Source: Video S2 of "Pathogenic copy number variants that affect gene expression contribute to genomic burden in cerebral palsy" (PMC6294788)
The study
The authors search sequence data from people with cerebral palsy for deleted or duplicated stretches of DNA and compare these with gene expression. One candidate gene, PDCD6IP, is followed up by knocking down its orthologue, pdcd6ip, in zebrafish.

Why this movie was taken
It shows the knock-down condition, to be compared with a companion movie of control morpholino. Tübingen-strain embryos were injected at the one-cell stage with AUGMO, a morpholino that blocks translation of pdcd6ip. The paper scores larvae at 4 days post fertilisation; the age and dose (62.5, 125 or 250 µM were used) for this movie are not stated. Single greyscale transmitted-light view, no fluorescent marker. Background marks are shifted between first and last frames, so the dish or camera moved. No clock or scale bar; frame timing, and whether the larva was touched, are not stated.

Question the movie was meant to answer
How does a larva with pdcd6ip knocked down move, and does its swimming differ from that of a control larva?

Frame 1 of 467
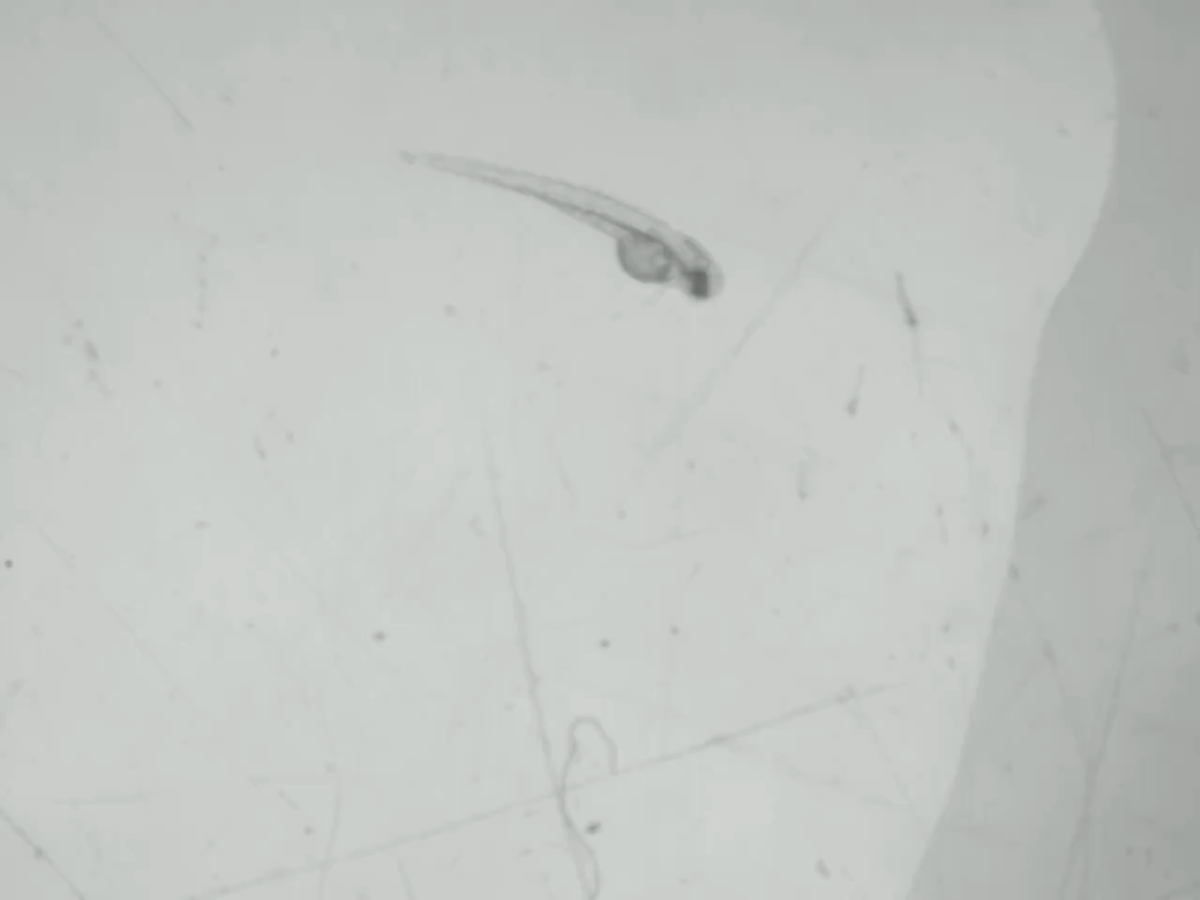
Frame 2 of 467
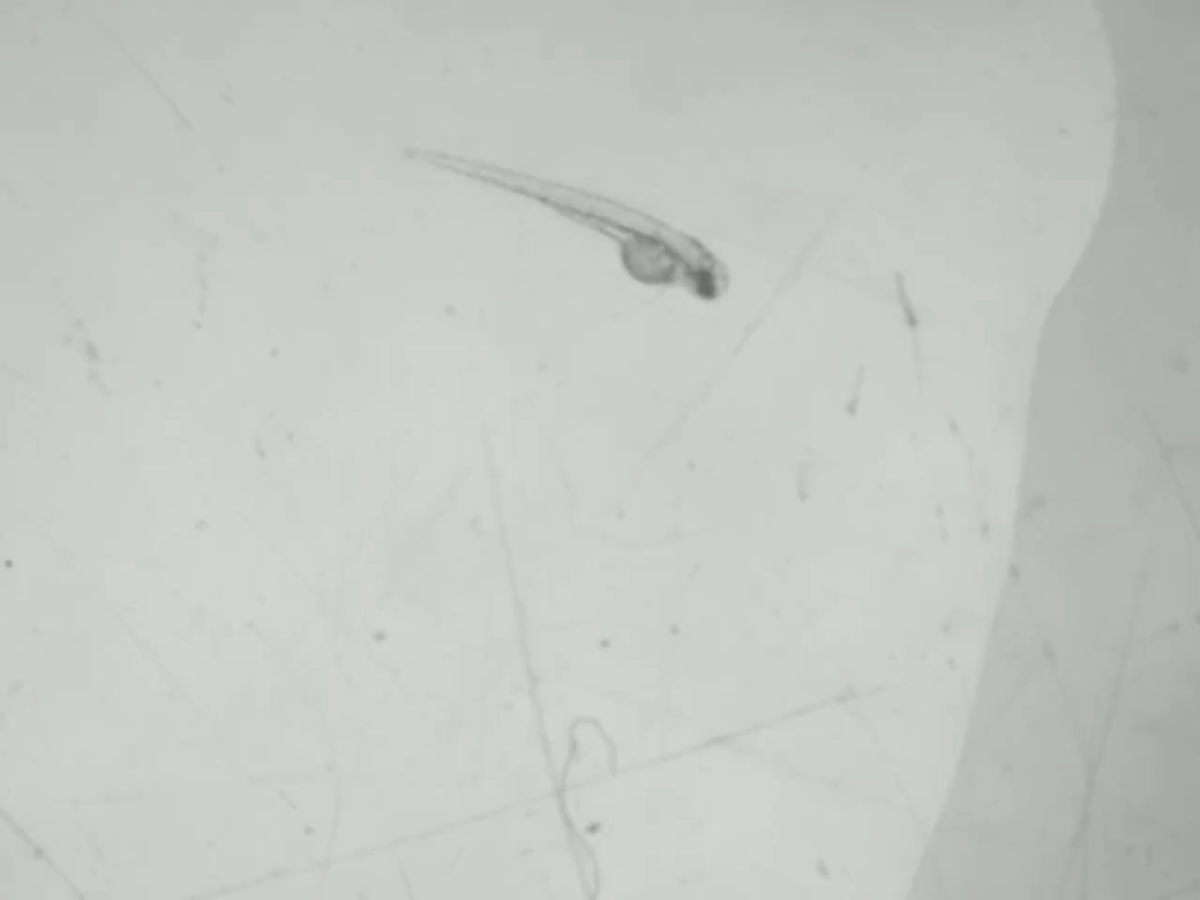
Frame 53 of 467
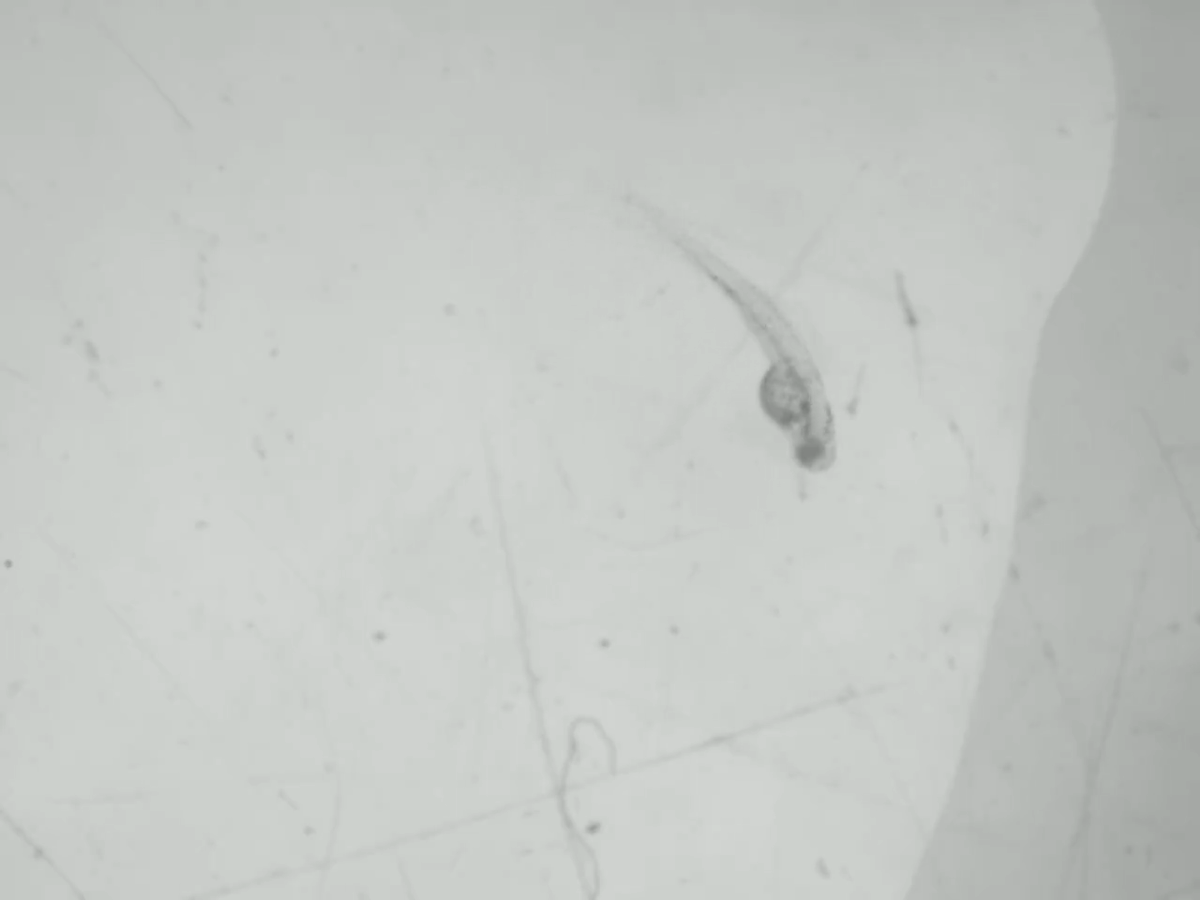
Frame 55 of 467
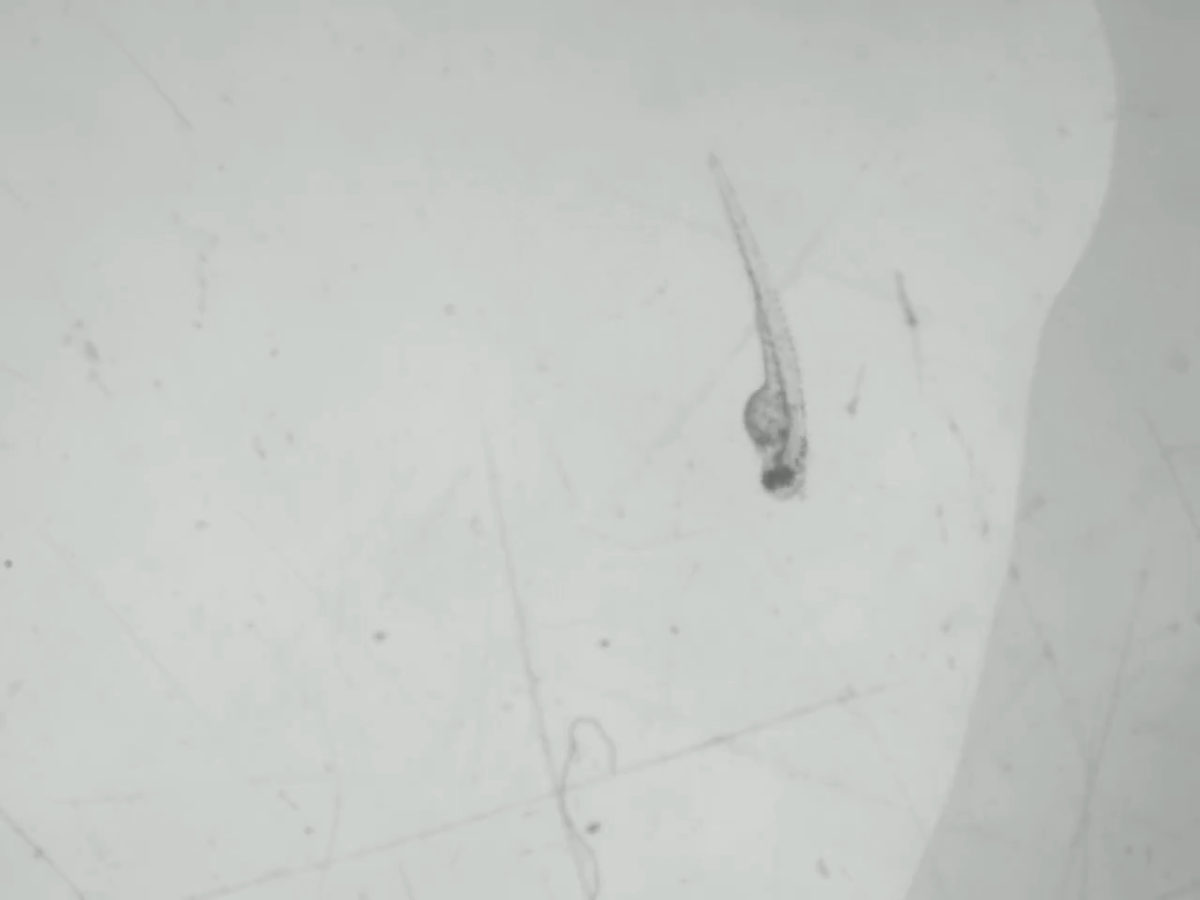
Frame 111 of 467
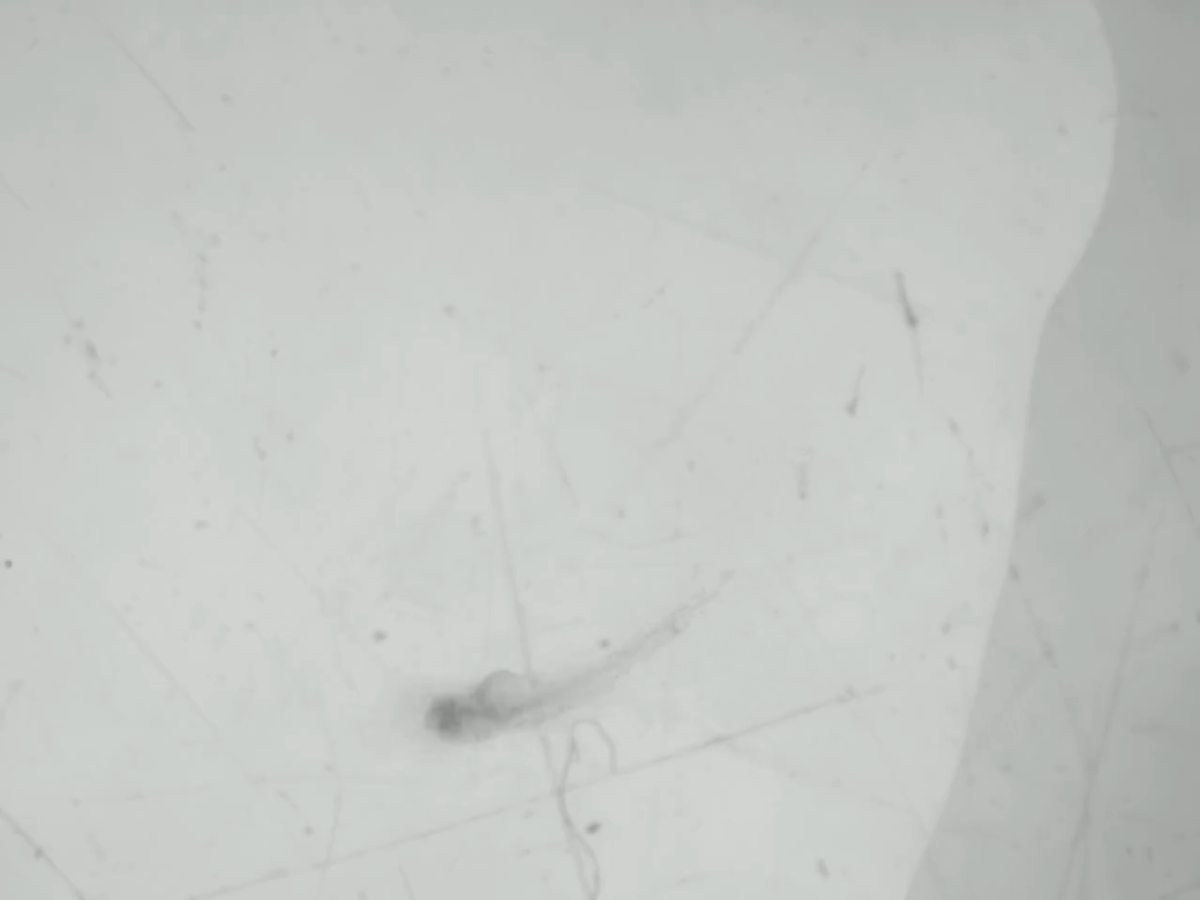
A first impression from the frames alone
The larva always lies on the same flank, and returns to that flank after each roll. Seen: whenever the yolk bulges to one side, it lies on the right-hand side of the larva's heading (frames 1, 51, 101, 240, 284, 317, 389 and 414, at very different headings). If the view is from above and not mirrored, the right flank faces up throughout. The larva rolls out of this pose around frames 113-151, then falls back onto the same flank, and never shows the opposite profile. Established: a larva with no balance sense and a heavy yolk could fall to either side, while left-right differences in otoliths or vestibular input give a consistent roll. Inference: the posture fault may be lateralised (unequal otoliths, asymmetric muscle tone or an off-centre yolk) and not a general loss of balance. The notes record lack of righting but not this constant side. One larva that seldom rolls fully could also keep one side by chance.

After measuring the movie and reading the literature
Knock-down larva keeps tilting onto one side
In one movie, a single zebrafish larva with pdcd6ip knocked down leans the same way in 180 of 201 tracked frames, but it was seen to roll upright and come back only once clearly and once probably, so the movie cannot tell a one-sided balance fault from a larva that seldom rolls over.

The tests that would show a one-sided balance fault could not be run: there is one knock-down larva, the ears and swim bladder are not resolved, age and dose are not stated, and it is unknown whether the image is mirrored.

Seen: the larva leans one way most of the time. With each frame rotated head-up, its yolk lies right of the heading in 180 of 201 tracked frames up to frame 300, and in 134 of 139 sharp ones, over seven of eight heading sectors. In 18 of 19 later frames scored by eye it is on the same side. The measure can see the other side: it gives the control larva a median of -0.15, against +0.16 to +0.22 in the knock-down's tilted poses.

Against the first reading: the yolk is left of the axis in 11 tracked frames, among them every frame from 140 to 148. This is a slight overshoot past upright, not a full opposite profile, but 'never' is too strong. Several late tracker values are also near zero or left (396, 420-423); by eye 396 is near upright and 422 yolk-right, so I treat the tracker as unreliable there.

'Returns after each roll' is too strong as well. Most excursions (96-134, 253-271) never pass upright. I count one clear return (148 to 155-161) and one probable one beside the forceps (396 to 414). Twice the larva is out of view. Two returns to one side have chance one in four. The many agreeing frames are mainly one held pose.

The single control larva also rests tilted, belly on the left of its heading, until touched. A tilted rest held to one side in a short clip is therefore not special to this knock-down larva. The two animals look unequal in stage.

Inferred: a large-yolked larva that balances poorly and seldom rolls over explains this most simply (about 60%). An off-centre yolk may bias it (about 20%). A lateralised vestibular or muscle fault gets about 10%: one-sided lesions can impair righting in one direction, but nothing here tests it.

The source paper reports erratic swimming, larger turn angles and malformations; its zebrafish passages, Fig. 1 and Fig. S3 give no lying side. Loss of upright posture after utricle disruption is known. What remains is one larva's constant flank, a lead for scoring siblings and no more.

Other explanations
1) Off-centre yolk or body curve giving a passive preferred side: about 20%. For: large yolk, projecting slightly left when near upright (140-148). Against: that may be roll overshoot; yolk symmetry is untested.
2) Lateralised vestibular or muscle-tone fault: about 10%. For: return to the same flank after overshoot. Against: only one clear and one probable return; the heading changes clockwise and anticlockwise, with no steady one-way circling; ears not resolved; untested in siblings.
3) Forceps, flow or floor slope setting the side: about 8%. For: late bouts are provoked, and the second return is beside the forceps. Against: same side at many headings and before forceps appear at about frame 251.
4) Viewing artefact: about 2% for the constancy. Mirroring would change the flank's name, not its constancy; so 'right flank up' is unproven.

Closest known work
Nearest opened: PMC10151581 (passages), a review: larvae with a disrupted utricle circle, roll or spiral and cannot balance upright. Same: loss of upright posture. Differs: no resting flank in the passages read. What is left as new is only one untreated-for-side detail: the same flank in one pdcd6ip morphant.
PMC10006170 (passages): one-sided ablation of tangential neurons impairs righting in one direction. Differs: imposed tilt, 6 dpf, targeted lesion.
PMC5606998 (passages): force on one otolith gives directional tail bends and eye roll. Differs: restrained fish.
PMC4827070 (passages): otolith fusion in one or both ears, circling, failure to keep posture. Differs: magnetic field; no flank in passages.
PMC5688164 (passages): cichlids with unequal utricular otoliths spin or loop in reduced gravity.
PMC4391947 (passages): other morphants are short with failed swim bladders; 41% of injected controls uninflated at 96 hpf. No posture in passages.
PMC10281257 (passages): under-inflated larvae sink. PMC4360185 (passages): otolith tethering; no flank found.
The search for pdcd6ip/Alix in zebrafish returned no balance study.

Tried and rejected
The full-resolution tracker returned no output; the half-resolution one works to about frame 300. Its values at 332-381, 388 and 394 are forceps, dish-edge or cut-off outlines; 414-419 are exaggerated. The values near zero or left at 420-423 disagree with the eye, probably because forceps masking cuts the outline, so I rely on no late tracker value. Lighting or heading dependence was rejected by the heading spread. Mirroring could not be resolved. Searches found no report of a fixed lying side, but cover only open-access titles and abstracts.

